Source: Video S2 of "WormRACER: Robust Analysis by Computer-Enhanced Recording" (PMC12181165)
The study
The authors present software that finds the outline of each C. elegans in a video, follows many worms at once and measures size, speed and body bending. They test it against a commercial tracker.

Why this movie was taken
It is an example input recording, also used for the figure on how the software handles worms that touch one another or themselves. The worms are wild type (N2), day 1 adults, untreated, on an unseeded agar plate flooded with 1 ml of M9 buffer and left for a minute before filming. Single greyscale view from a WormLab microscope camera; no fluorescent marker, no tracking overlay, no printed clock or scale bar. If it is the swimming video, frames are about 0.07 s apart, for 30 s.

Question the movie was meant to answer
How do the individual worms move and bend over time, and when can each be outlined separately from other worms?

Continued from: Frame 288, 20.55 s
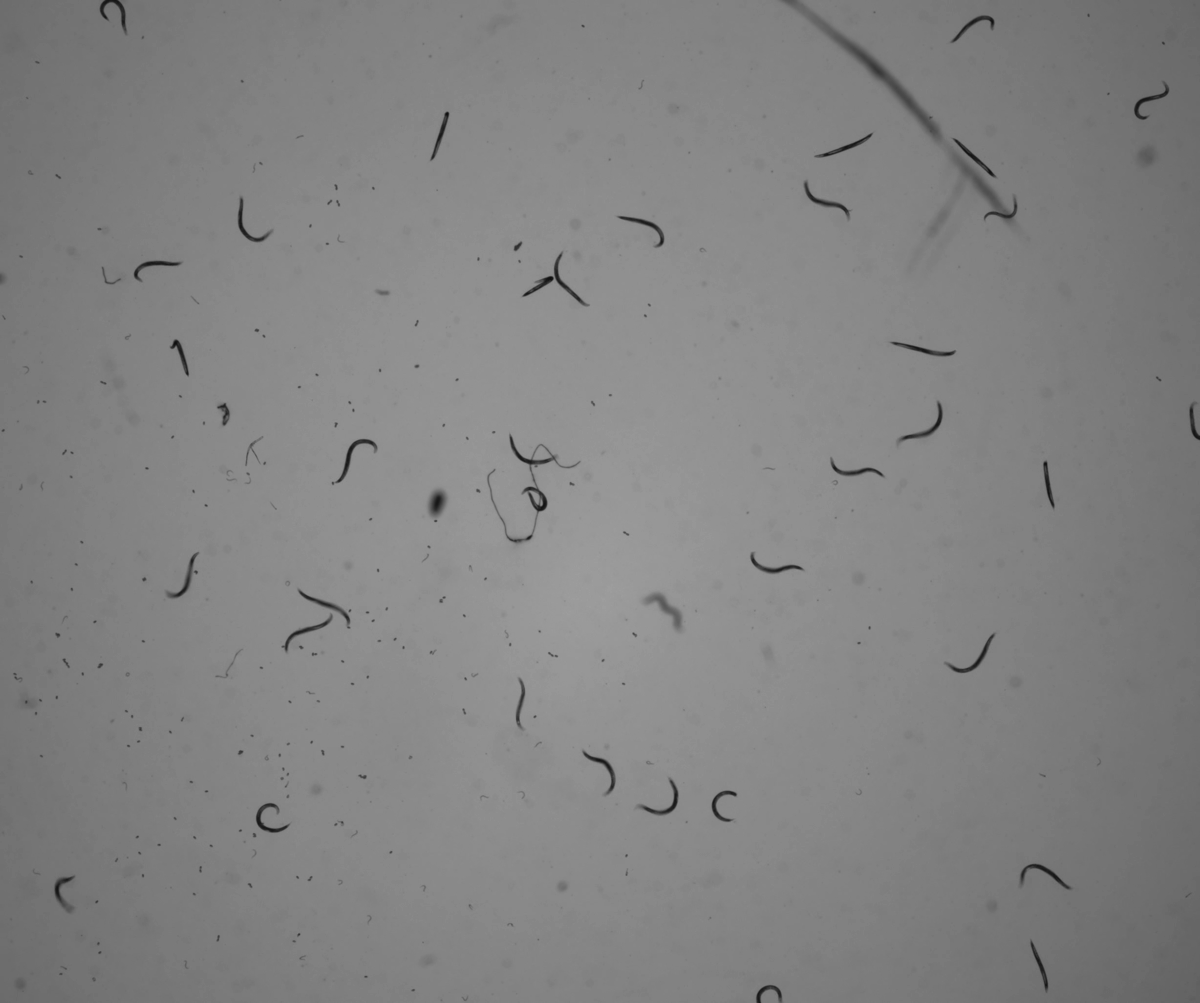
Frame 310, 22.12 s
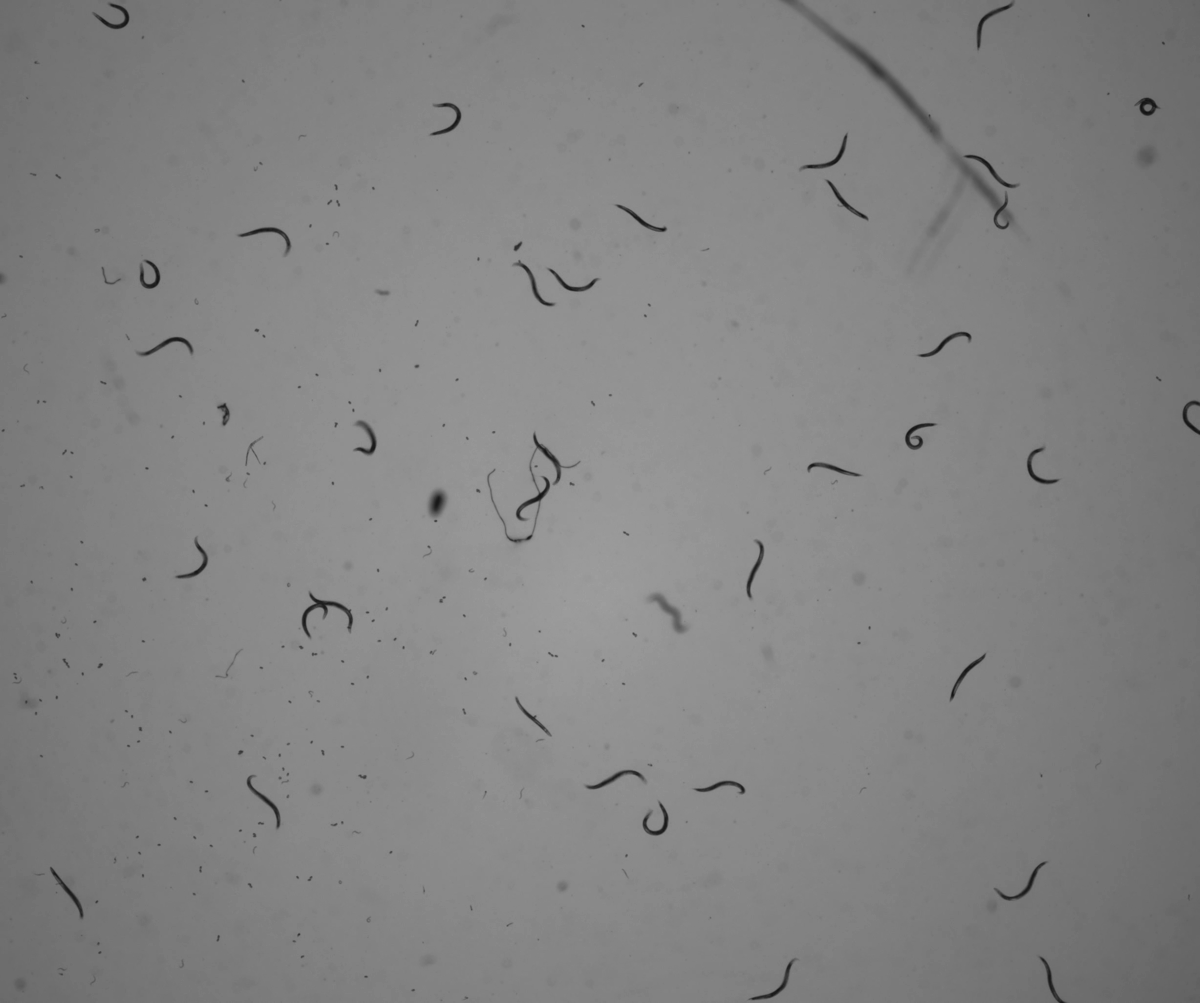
Several adults break from thrashing to coil and emerge facing a new way, so coiling probably works as a turn. The adult left of the dark blob curls from 20.84 s, stays looped to about 21.3 s and reopens by 21.62 s about a quarter turn away; this ring is far shorter than its last. The swimmer right of the blurred worm bends tightly at 20.84 s, opens, stays curled from 21.62 to 21.84 s, then lies nearly perpendicular to its earlier axis. Whether their travel follows the new heading remains to be seen. The far-upper-right adult bends once to the opposite side, closes by about 21.7 s and remains ringed at 22.12 s.

Alternation continues elsewhere: the upper adult of the right-hand pair reverses its bend from 20.98 through 21.9 s, a half-beat near 0.31 s (1.6 Hz). The upper-left-of-centre adult, nearly straight until 21.34 s, curves into a deep U, probably as its bending plane rolls into view.

The upper-centre pair parts, touches and parts again while bending; the left pair and the fibre worms still overlap, blocking separate outlines.

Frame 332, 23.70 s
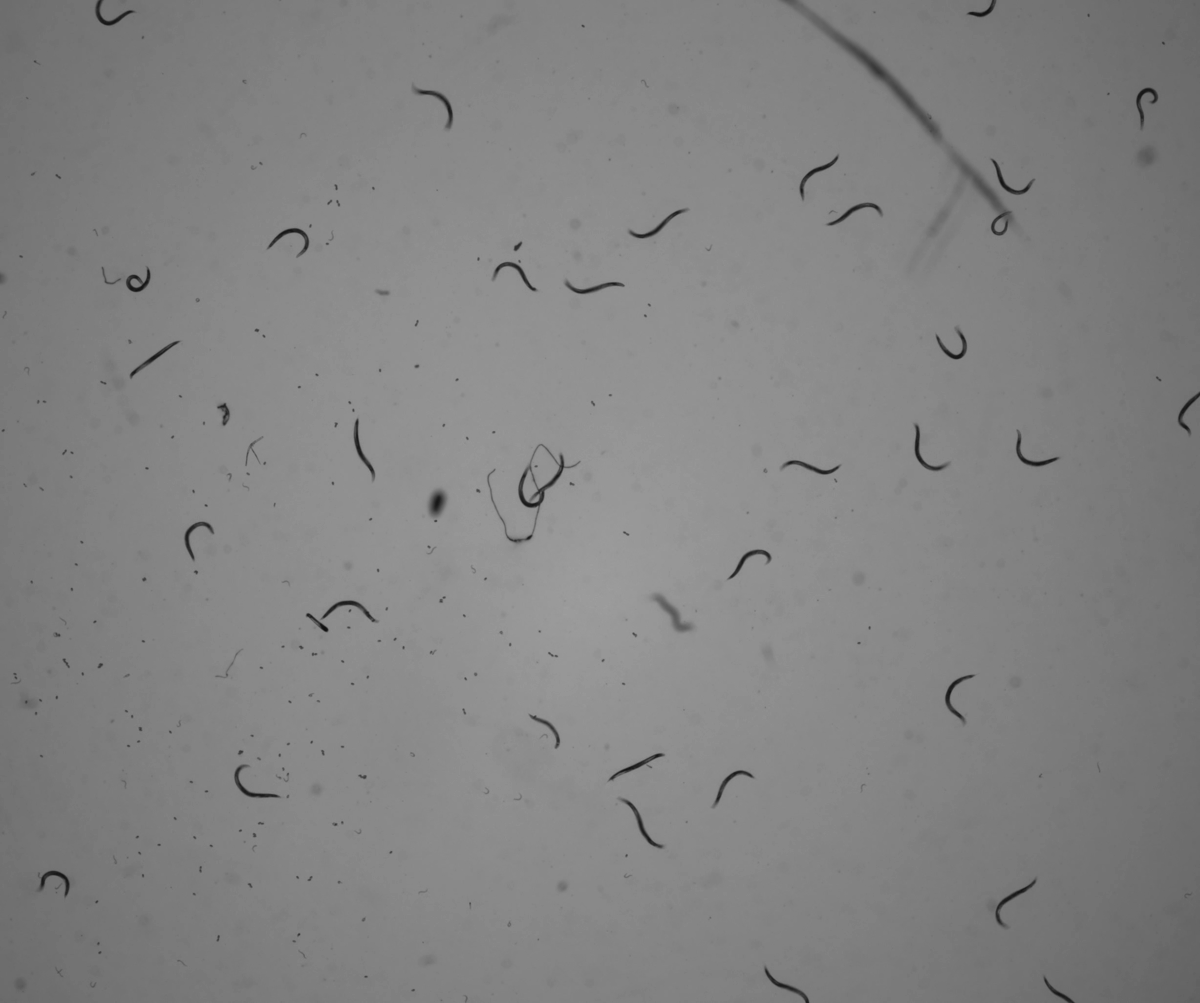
The adults change heading without an immediate new course. Since its quarter turn, the adult left of the dark blob has bent only through hooks and shallow Ss and stays within a body length of where it started, so its coil reoriented the body but no new course is visible yet. Coil release is again fast: the far-upper-right adult is ringed at 22.12 s, frees one end by 22.41 s and is an S at 22.63 s. The swimmer above and right of the blurred worm curls at 22.63–22.91 s and reopens on a new axis.

The far-left adult rings near 22.1, 22.7 and 23.6 s. Between the first two it only loosens, without bending the other way; between the last two it makes one opposite bend. Coils thus look like exaggerated beats that may be held or repeated on one side. Beat rate also varies: its upper-right neighbour arches alike near 22.3, 23.0 and 23.7 s, about 1.4 Hz, slower and with deeper bends than the roughly 1.7 Hz it kept during the first few seconds.

The lower-central trio is cleanly separate, while the left and fibre pairs remain tangled.

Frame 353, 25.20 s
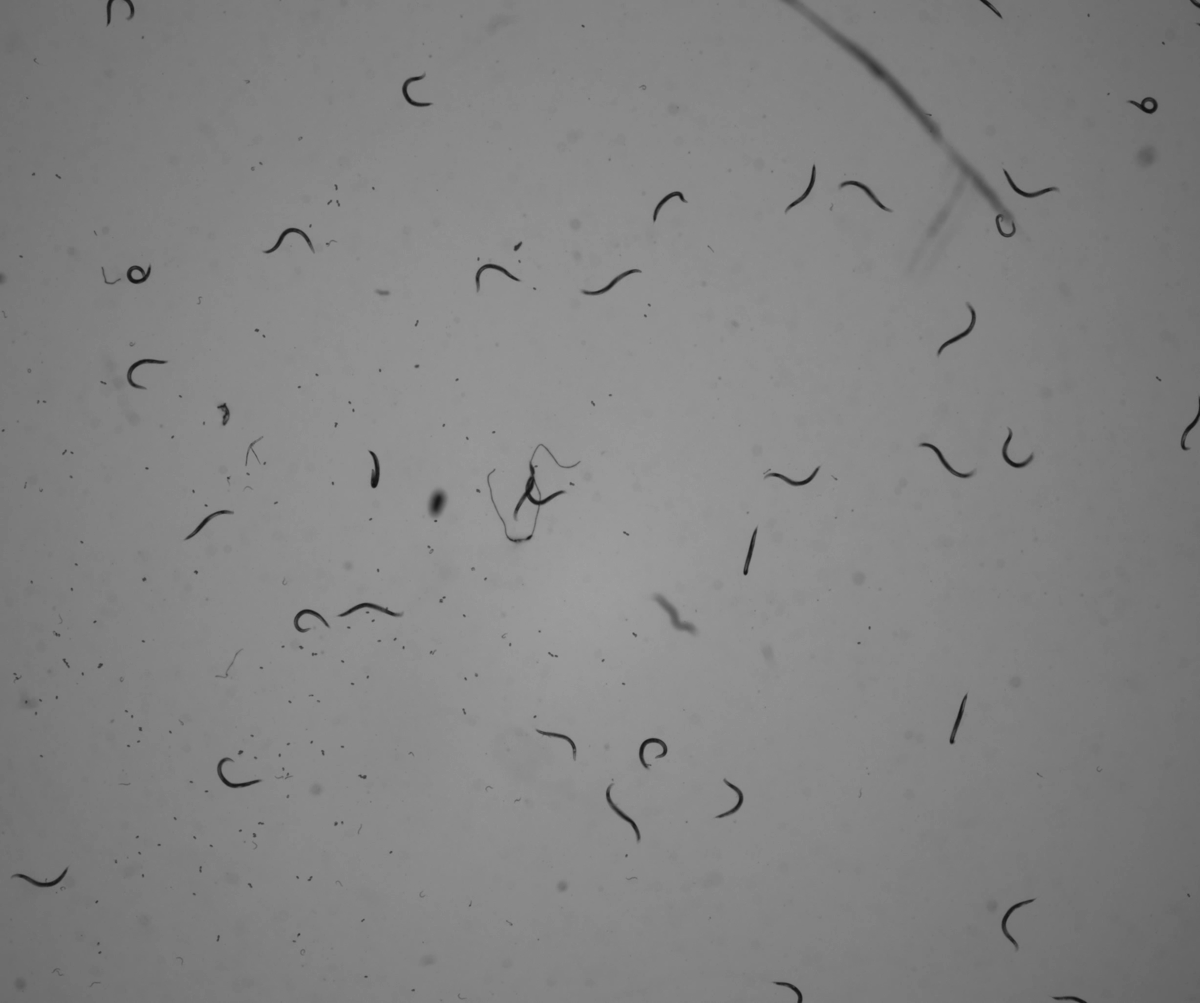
Sustained coiling again proves to be one held phase of a slow beat. The far-upper-right adult swings from an opposite bend through a hook, closes near 23.85 s, is still shut at 24.99 s and by 25.20 s has freed only one end. This is its seventh closure since 12.7 s: each has followed a single opposite bend, and they have lengthened from about 0.3 s to well over 1 s while their spacing grew from 1.5 to 2.2 s. Prolonged contraction on the same side, deepening cycle by cycle, fits this better than separate random turns. The adult left of the dark blob went through a nearly identical series earlier. The far-left adult opens to a hook and a C, then looks ringed from about 24.6 through 25.20 s, about two half-beats.

Brief coils also occur: the adult above the blurred worm rings at 23.91 s, opens about a quarter turn away by 24.20 s, curls again at 24.70 s and swings back to a steep axis. Successive turns can thus partly cancel, which may help explain its poor net travel.

The habitual coiler left of the dark blob instead alternates at roughly 1.6 Hz, then looks short and thick, probably tilted. The left pair separates by 24.92 s; the fibre worms remain tangled.

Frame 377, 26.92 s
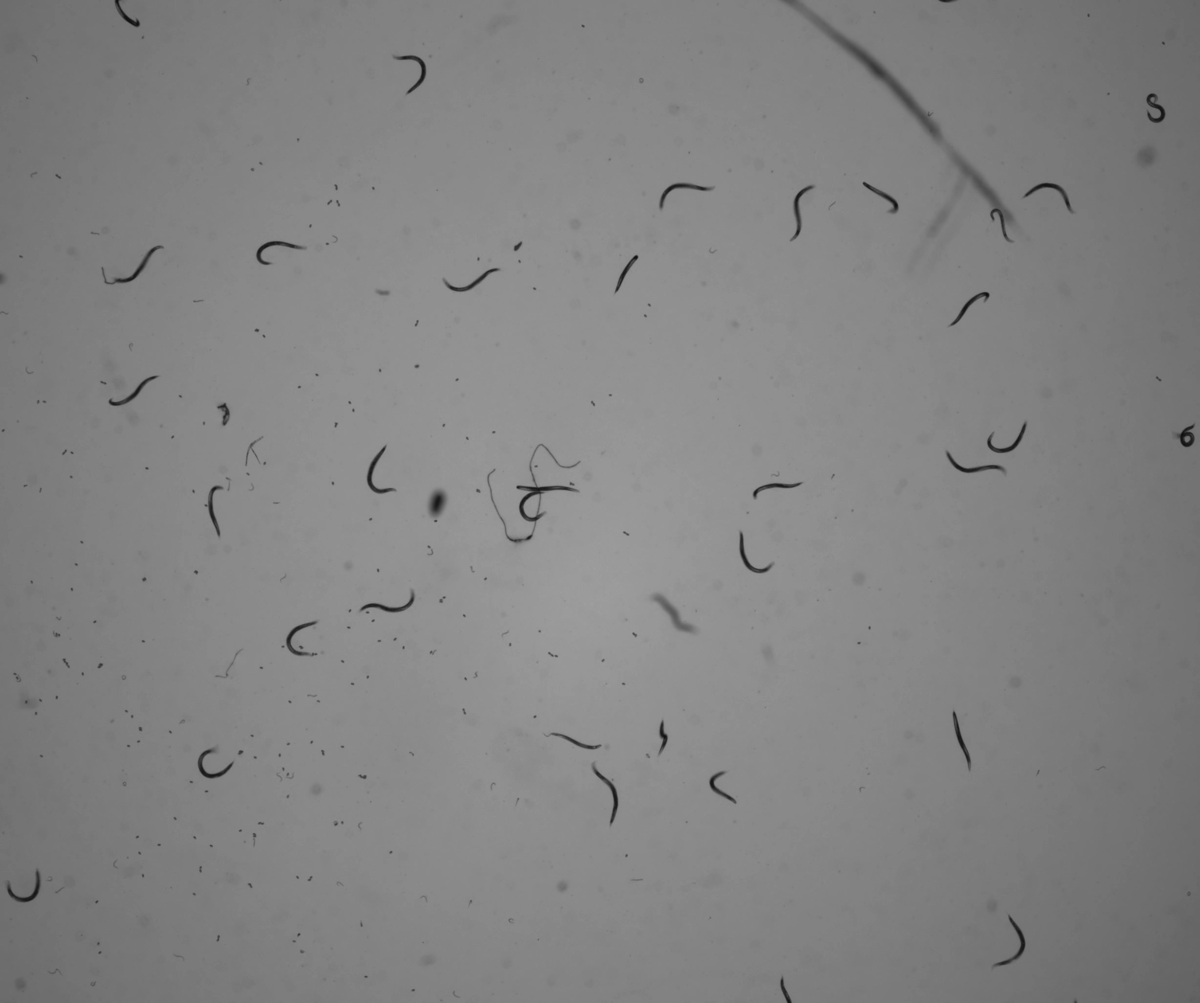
The adults keep dorsal-ventral alternation and coiling side by side, but coil release now looks less uniform. The small adult at the tip of the scratch tightens into a ring by 25.49 s, frees one end by 26.06 s while the other stays looped through 26.35 s, and is still hooked at 26.92 s. Its one-sided contraction probably fades progressively along the body, so opening within about 0.2 s is not the general rule. The right-edge adult coils by 26.06 s and stays compact to 26.92 s, about three ordinary half-beats.

Meanwhile, the left adult of the right-hand pair reverses its bend throughout, three cycles at about 1.9 Hz, even as its neighbour draws close enough to nearly touch it. The swimmer above the blurred worm, straight at 25.20 s, curls at 26.06 s and then alternates, so its bending plane probably rolled into view. The lower-central adult that was ringed ends short and kinked, probably tilted. The far-upper-right adult uncoils, bends the other way and then tightens into a compact S. The fibre worms still overlap.

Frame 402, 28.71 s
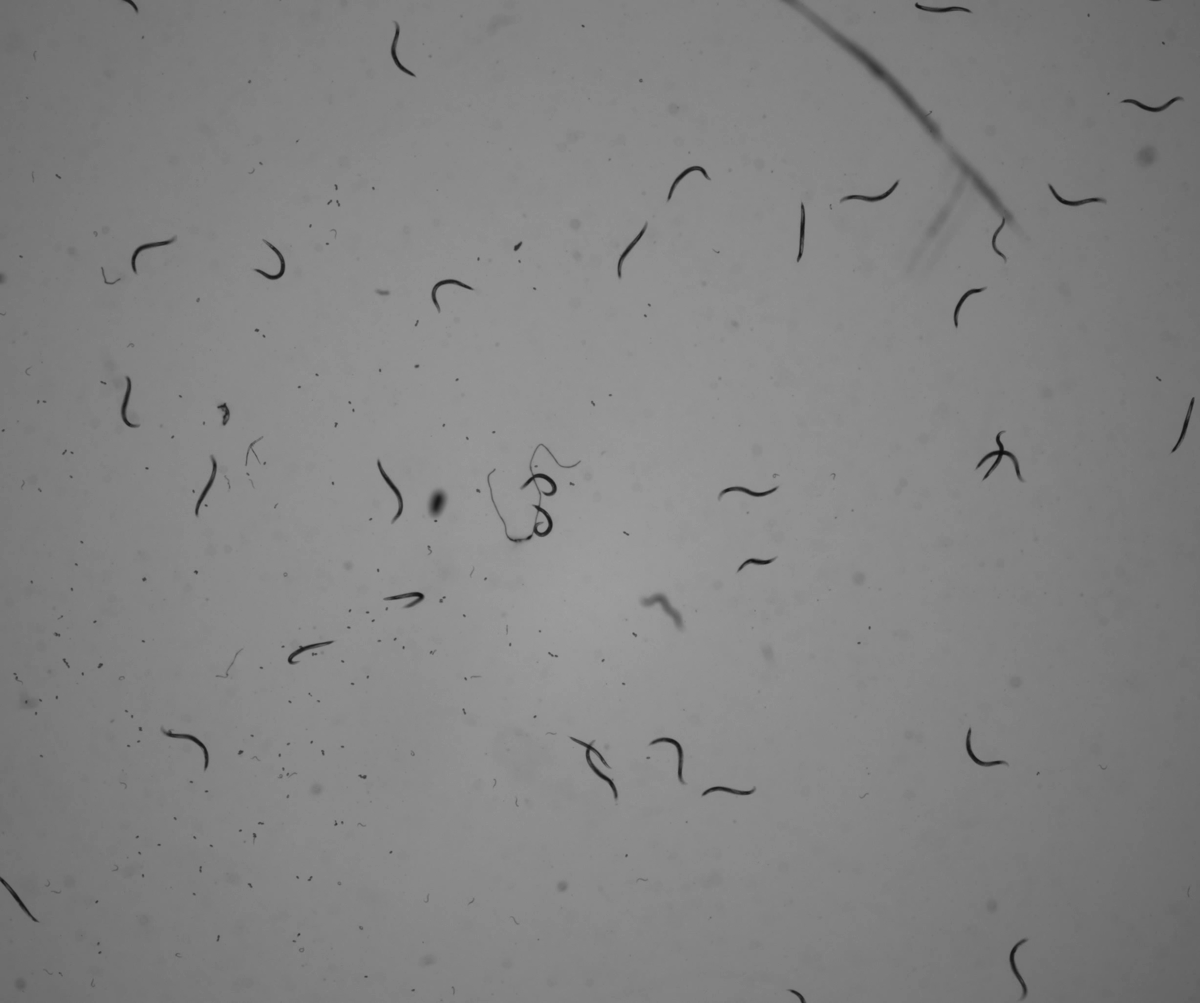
Most adults keep alternating dorsal and ventral contraction, and the habitual coiler left of the dark blob now swims without ringing. Its bend returns to the same side at 26.92, 27.49 and 28.14 s, with opposite bends between, about 1.6 Hz, so its coiling was probably a passing state and not a fixed motor defect.

Coil release is quick in two others. The right-edge adult is closed at 26.92 s but open by 27.21 s. The adult just left of the scratch tip loops at 27.78–28.14 s, then opens by 28.42 s along a clearly rotated axis. The far-upper-right adult instead stays compacted in a tight S through 27.49 s before unfolding, so opposite sides can hold strong bends in different body regions.

The short, kinked lower-central adult regains full length by 27.21 s, confirming tilt. The right-hand pair recrosses, and the lower-central pair merges while its upper member keeps beating near 1.65 Hz; both pairs again lose separate outlines.

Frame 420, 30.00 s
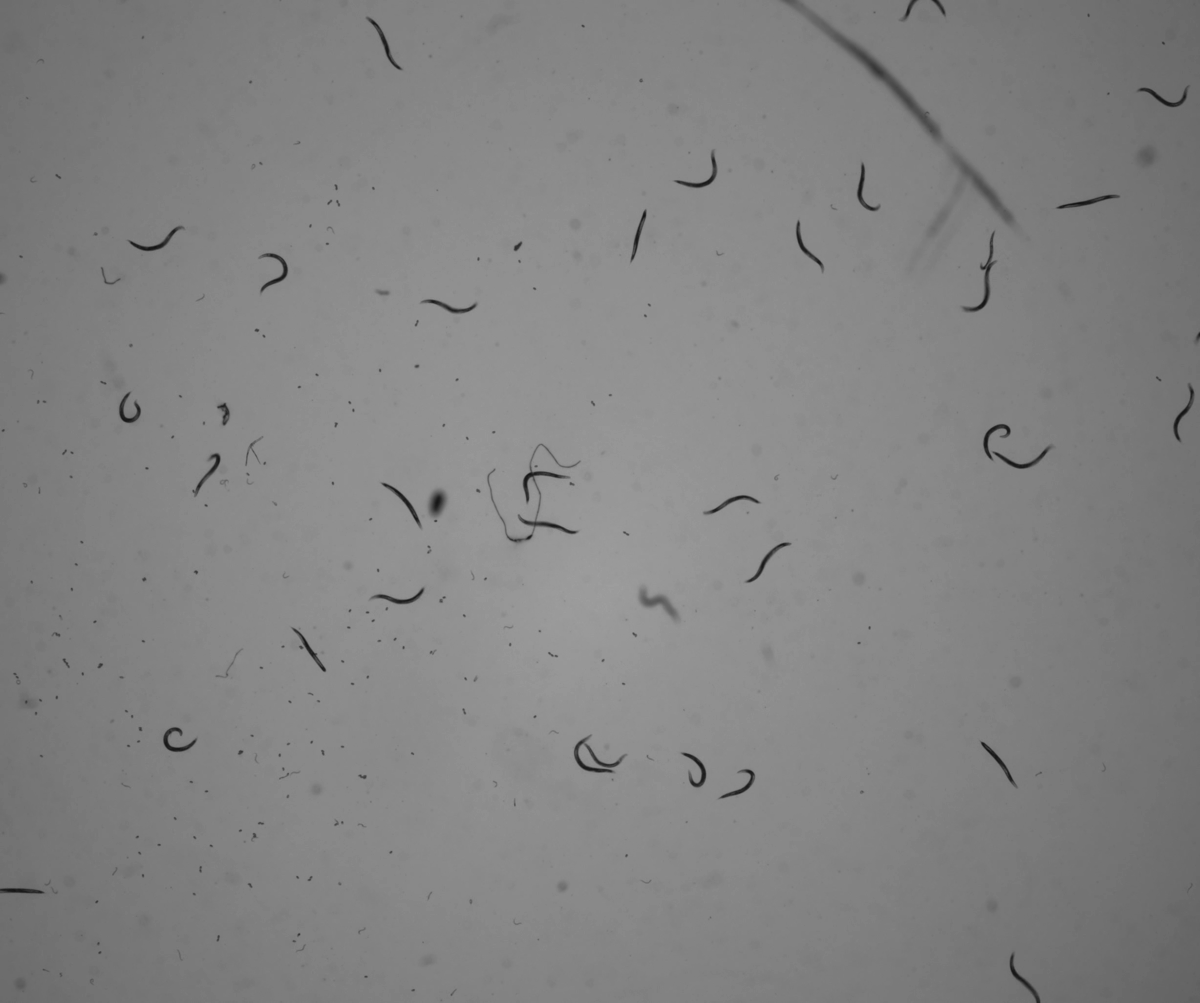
The adults end the recording still alternating dorsal and ventral contraction, and two touching ones beat at the same rate. The pair left of the lower-central trio repeats almost the same joint shapes every 0.64 s (28.93 and 29.57 s, 29.14 and 29.79 s, 29.36 and 30.00 s), about 1.6 Hz. Known work shows crowded swimming worms can fall into step through body contact; here, however, both already beat every 0.6 s or so at 24.8–26.6 s, before they touched, so similar natural rates explain the match without coupling.

The fibre pair also coils together: both are ringed from about 28.8 to 29.3 s, the lower opens first, and both extend by 30.00 s. This qualifies my claim that coils are independently timed, but the upper one had ringed alone near 27.5 s, so coincidence remains likely. Elsewhere, the lower adult of the former left pair, ringed through about 29.2 s, reopens about a quarter turn away, while a far-left adult closes only at 30.00 s.

The blurred worm, which had crept forward about a body length, now slides back along its own track, as a crawling worm does when it reverses. The right-hand pair slides to end contact and the scratch-tip worm meets its neighbour, so isolated swimmers stay separable but touching ones do not.

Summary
Day 1 adults swim by alternately contracting their dorsal and ventral body-wall muscles, throwing the body into C shapes and shallow Ss. At the assumed 14 fps a typical beat takes 0.64–0.72 s (about 1.4–1.6 Hz), and the fastest steady swimmers reach about 2 Hz. Individuals were mostly out of step and still alternated at 30.00 s. They covered about 0.17 body lengths per second over 5 s stretches, and travel depended on bending depth: shallow beaters made about 0.20, deep benders about 0.09. One steady swimmer moved four body lengths in 30 s, while the adult left of the dark blob stayed within about one.

Many adults closed into rings, probably through sustained one-sided contraction. Among worms that could be followed singly, 16 made 41 rings, half of them shorter than about 0.4 s and a few longer than 1 s; only six began in the first 10 s and twenty between 10 and 20 s. Rings were often a stretched phase of the beat, with an opposite bend before the next one. Release was sometimes abrupt (19.83 s) and sometimes spread from one end (25.49–26.92 s). Across a ring the body axis turned by a median of 38°, against 13° in ring-free stretches, so rings reorient worms, although lasting new courses were not established. Touching worms kept bending and often separated, so contact did not stop the motor rhythm.

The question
Largely. The movie shows each isolated worm's bending and travel, and isolated worms are separable throughout, as most are at 0.00, 9.09 and 30.00 s. Outlines merge when bodies touch or cross: the right-hand pair overlaps at 7.37 s, separates by 15.39 s and recrosses by 28.71 s; the fibre worms overlap at 23.70 s. Rings (9.09, 16.25 s) keep a worm distinct from its neighbours but bring its body against itself. Worms that tilt or roll look short or straight, so their bending is underestimated. Some leave the field. Absolute rates need a confirmed frame rate, and software performance cannot be judged without its overlay.

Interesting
1. A stereotyped coiling bout in untreated wild types. The adult left of the dark blob ringed seven times from 7.6 to 19.7 s, and the far-upper-right adult seven times from 12.7 to about 25 s. In both, each ring followed one opposite bend, so all fell on the same side; the spacing grew from 1.5 s to over 2 s and the rings from about 0.4 s to about 1.5 s. Both later beat without ringing. Deep turns on agar are body waves with an added curvature pulse (PMC5030097), and curling is a known swimming posture (PMC4102393). I am confident of the pattern, unsure of the cause, which could include recent flooding. Filming from immersion onward, with calcium imaging of turning neurons such as RIV and of motor neurons, would test it.

2. Rolling while swimming. Repeated short, straight views followed by full bends suggest adults turn onto another plane. About 30% of day 1 wild types are reported to mix in left-right bends and flip (PMC12593005); confidence is moderate because no vulva is resolved. Higher magnification would settle it.

3. A second gait beside swimmers. The blurred worm kept several short waves, crept about one body length, then backed up along its track near the end. Its waveform resembles the worms in the companion crawling recording, so it probably crawls against or within agar, though illness is possible; confidence is moderate. Freeing it into M9 would show whether it switches to thrashing. By contrast, matched beating in the touching pair at 28.93 s needs no coupling, since both worms had the same rate before contact.

